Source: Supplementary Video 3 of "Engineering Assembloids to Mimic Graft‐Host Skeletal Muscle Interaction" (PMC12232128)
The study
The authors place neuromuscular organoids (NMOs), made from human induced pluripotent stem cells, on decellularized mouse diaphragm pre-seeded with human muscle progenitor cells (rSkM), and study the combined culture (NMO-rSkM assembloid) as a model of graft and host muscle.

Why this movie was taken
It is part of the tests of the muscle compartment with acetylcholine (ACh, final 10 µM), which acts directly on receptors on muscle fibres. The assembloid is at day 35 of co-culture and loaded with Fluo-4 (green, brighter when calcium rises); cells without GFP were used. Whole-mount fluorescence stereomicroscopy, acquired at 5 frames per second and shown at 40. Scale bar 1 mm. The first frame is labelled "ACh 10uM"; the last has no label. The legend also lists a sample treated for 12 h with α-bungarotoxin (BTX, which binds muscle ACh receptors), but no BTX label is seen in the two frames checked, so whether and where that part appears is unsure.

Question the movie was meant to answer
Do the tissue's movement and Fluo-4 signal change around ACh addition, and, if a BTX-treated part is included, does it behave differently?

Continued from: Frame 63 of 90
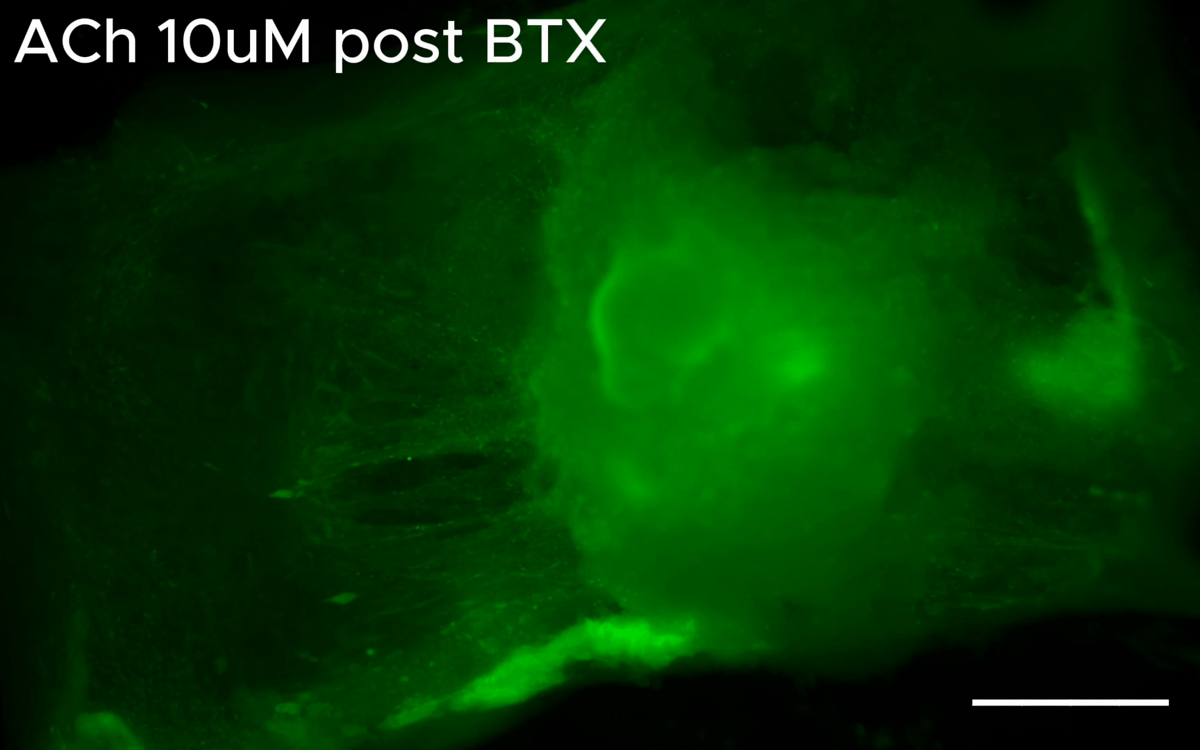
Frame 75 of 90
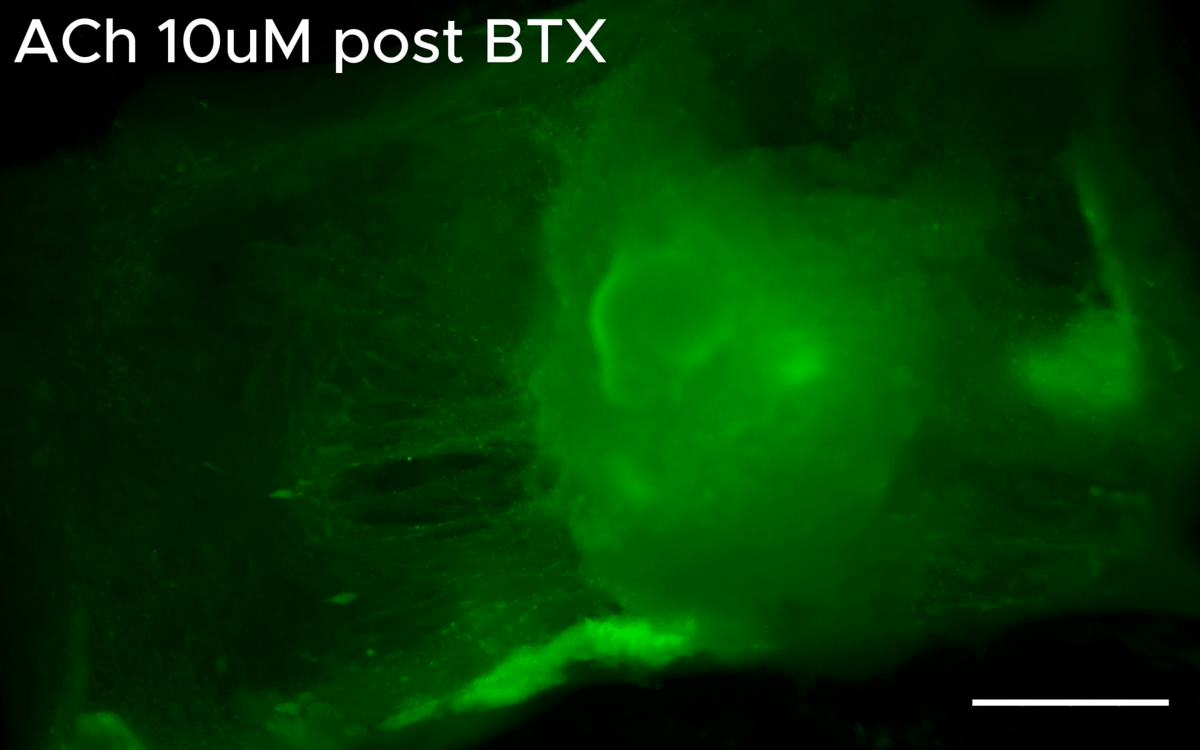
Individual fibres in the BTX-treated assembloid stay active while the tissue as a whole stays still. The thin fibre beside the slits brightens again at frame 69, seven frames after its last transient, and fades in about three frames. The fibre group beyond the organoid slowly loses its calcium, from about 8% above its starting level to 4%, then rises again at frame 72 together with a parallel neighbour before resuming its fall. Brief transients in one fibre and a long plateau in another suggest separately excited cells, not one dose of ACh reaching all of them.

Sheet and organoid show no shared Fluo-4 rise, and the strands, slit borders and organoid margin hold their positions. A few active fibres in a millimetre-scale matrix may pull too weakly to move it visibly.

Blocked muscle receptors should silence both added ACh and ACh released by motor neurons, so these transients probably arise within the fibres, by spontaneous depolarization or calcium release, unless block is incomplete. In other systems, many neuronal nicotinic receptors and all muscarinic receptors resist BTX, so the organoid's neurons could still respond; no organoid-wide calcium rise is visible, though thick tissue could hide one.

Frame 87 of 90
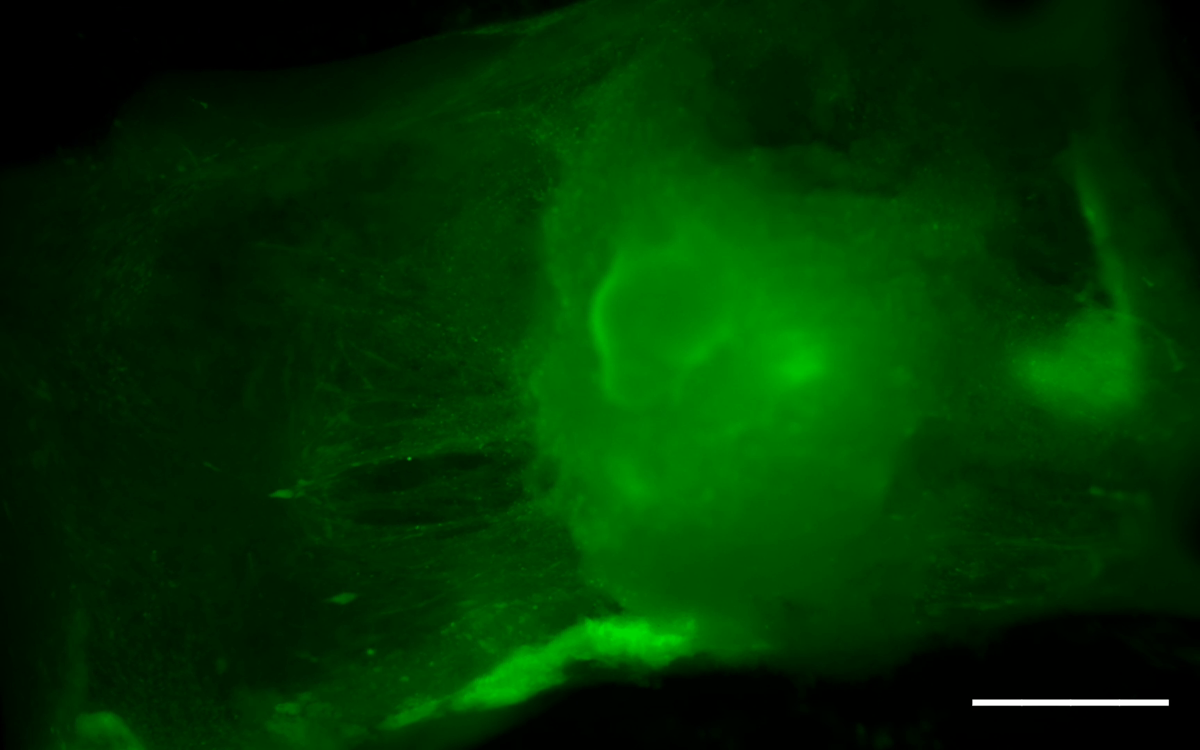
The active fibres of the BTX-treated assembloid become sparser while the tissue stays still. The fibre group beyond the organoid returns to its starting Fluo-4 level by about frame 84, which completes a transient lasting some five seconds if each frame is one acquired frame. The thin fibre beside the slits fires once more, at frame 82, after a pause about twice its earlier interval, as irregular self-excited myotubes might. Strands, slit borders and small points among the cells hold their place, so no visible pull reaches the matrix.

The ACh label disappears after about as long as in the first recording, so it is probably a timed caption, not a mark of ACh addition or washout.

The contrast between the recordings is now clear: untreated tissue raised Fluo-4 over most of its area and drew inward, whereas after BTX only isolated fibres fire and the tissue does not move. This fits loss of nicotinic drive with intracellular calcium release preserved in at least those fibres. It is still one assembloid, with ACh timing unmarked and contractile ability after BTX untested.

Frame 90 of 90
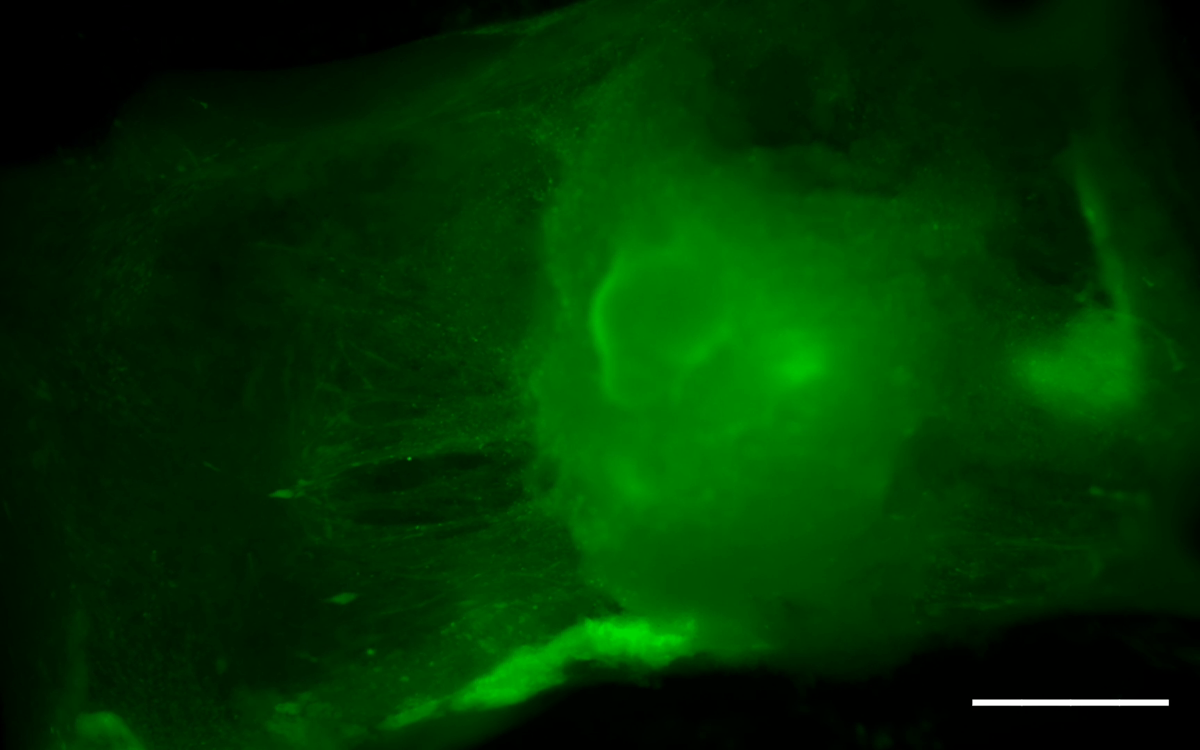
The thin fibre beside the slits fires once more at frame 88, brightening by about 3–4% along its length against its surroundings and fading toward the last frame. It does so only six frames after its previous transient, so the cell stays excitable to the end of the recording even with its receptors presumably blocked. No other fibre joins it, and neither sheet nor organoid shows a shared Fluo-4 rise.

The strands still converge on the organoid's margin and the slits beside it stay open, so this single fibre does not visibly move the tissue. Its shape probably rests on the matrix and on steady, non-twitch tension in the cells, neither of which needs open nicotinic receptors.

Sparse, unsynchronized firing is what receptor block predicts if the block spares the fibres' own excitability. The movie therefore supports ACh acting through nicotinic receptors in the untreated tissue, although a single before-and-after pair cannot exclude loss of responsiveness for other reasons during the 12 h.

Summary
The assembloid couples a neuromuscular organoid to a muscle-cell-seeded diaphragm matrix. In muscle generally, ACh opens nicotinic receptors, the fibre depolarizes, the sarcoplasmic reticulum releases calcium and the fibre contracts. Times assume one movie frame per acquired frame (0.2 s).

In the untreated recording (frames 1–50, about 10 s), signal and position were flat for three frames. At frame 4, Fluo-4 in the aligned strands beside the organoid jumped by about 20%, peaked near 32% at frame 10 and declined to about 15% by frame 50. The far patch gained up to 17% and the organoid about 7%; the far end of the sheet did not change. The tissue drew inward around the organoid by roughly 13–30 µm by frames 16–28, later than the calcium peak, and then partly recoiled.

Frame 51 cuts to the BTX-treated recording (about 8 s). It shows no tissue-wide rise and no inward pull, but a few millimetre-long fibres fire: several together at frame 55, a group beyond the organoid from frame 60 to about 84, and one thin fibre at frames 55, 62, 69, 82 and 88.

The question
Yes. Untreated tissue raised Fluo-4 and contracted slowly; after BTX both the broad rise and the movement were absent. This supports ACh acting through muscle nicotinic receptors. Focus cannot easily explain the rise, because large areas brightened without any neighbour dimming, and convergent movement with a fixed far end is hard to blame on stirring. The remaining fibre transients show that calcium release survived BTX in some cells, probably myotubes, so the lost response is not simply dead tissue.

The paper's other movies fit. In the sheet without an organoid, ACh lights up individual fibres. Glutamate, which should act on neurons, raises Fluo-4 in what appears to be the same assembloid before BTX, with no tissue-wide rise after it.

Limits remain. ACh timing is not marked, and frames may have been trimmed where the responses start. Each condition appears once, absolute brightness cannot be compared across the cut, part of the organoid's rise may be light from the sheet below, and contraction after BTX was not tested by direct depolarization.

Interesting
First, the thin fibre beside the slits fires at intervals of six or seven frames (1.2–1.4 s), with one gap about twice as long. It may be a spontaneously active myotube whose rhythm skipped a beat. I am fairly sure the transients are real, less sure that the cell is muscle and that the rhythm is independent of ACh; trimmed frames could alter the first interval. Longer recording without ACh, tubocurarine or tetrodotoxin, and later myosin staining would test this.

Second, at frame 55 fibres nearly 3 mm apart brighten in the same frame after BTX. A shared nerve input through incomplete block is possible, and so is a mechanical stimulus; confidence is low. Blocking nerve firing, or labelling free receptors with fluorescent BTX afterwards, would separate these.

Third, calcium leads movement and the sheet is still partly contracted after about nine seconds, more like a contracture than a twitch. Sustained ACh, slow calcium clearance or slow matrix recoil could cause it. Washing out ACh during force measurement would show which.

Fourth, after BTX the slits look wider, the sheet's lower edge is drawn in and the organoid's margin and rounded, bright-rimmed compartment are clearer. Cells may have compacted the matrix over 12 h, but tilt, handling or focus could do the same; confidence is low to moderate. A BTX-free control with matrix markers and a myosin inhibitor would test it.

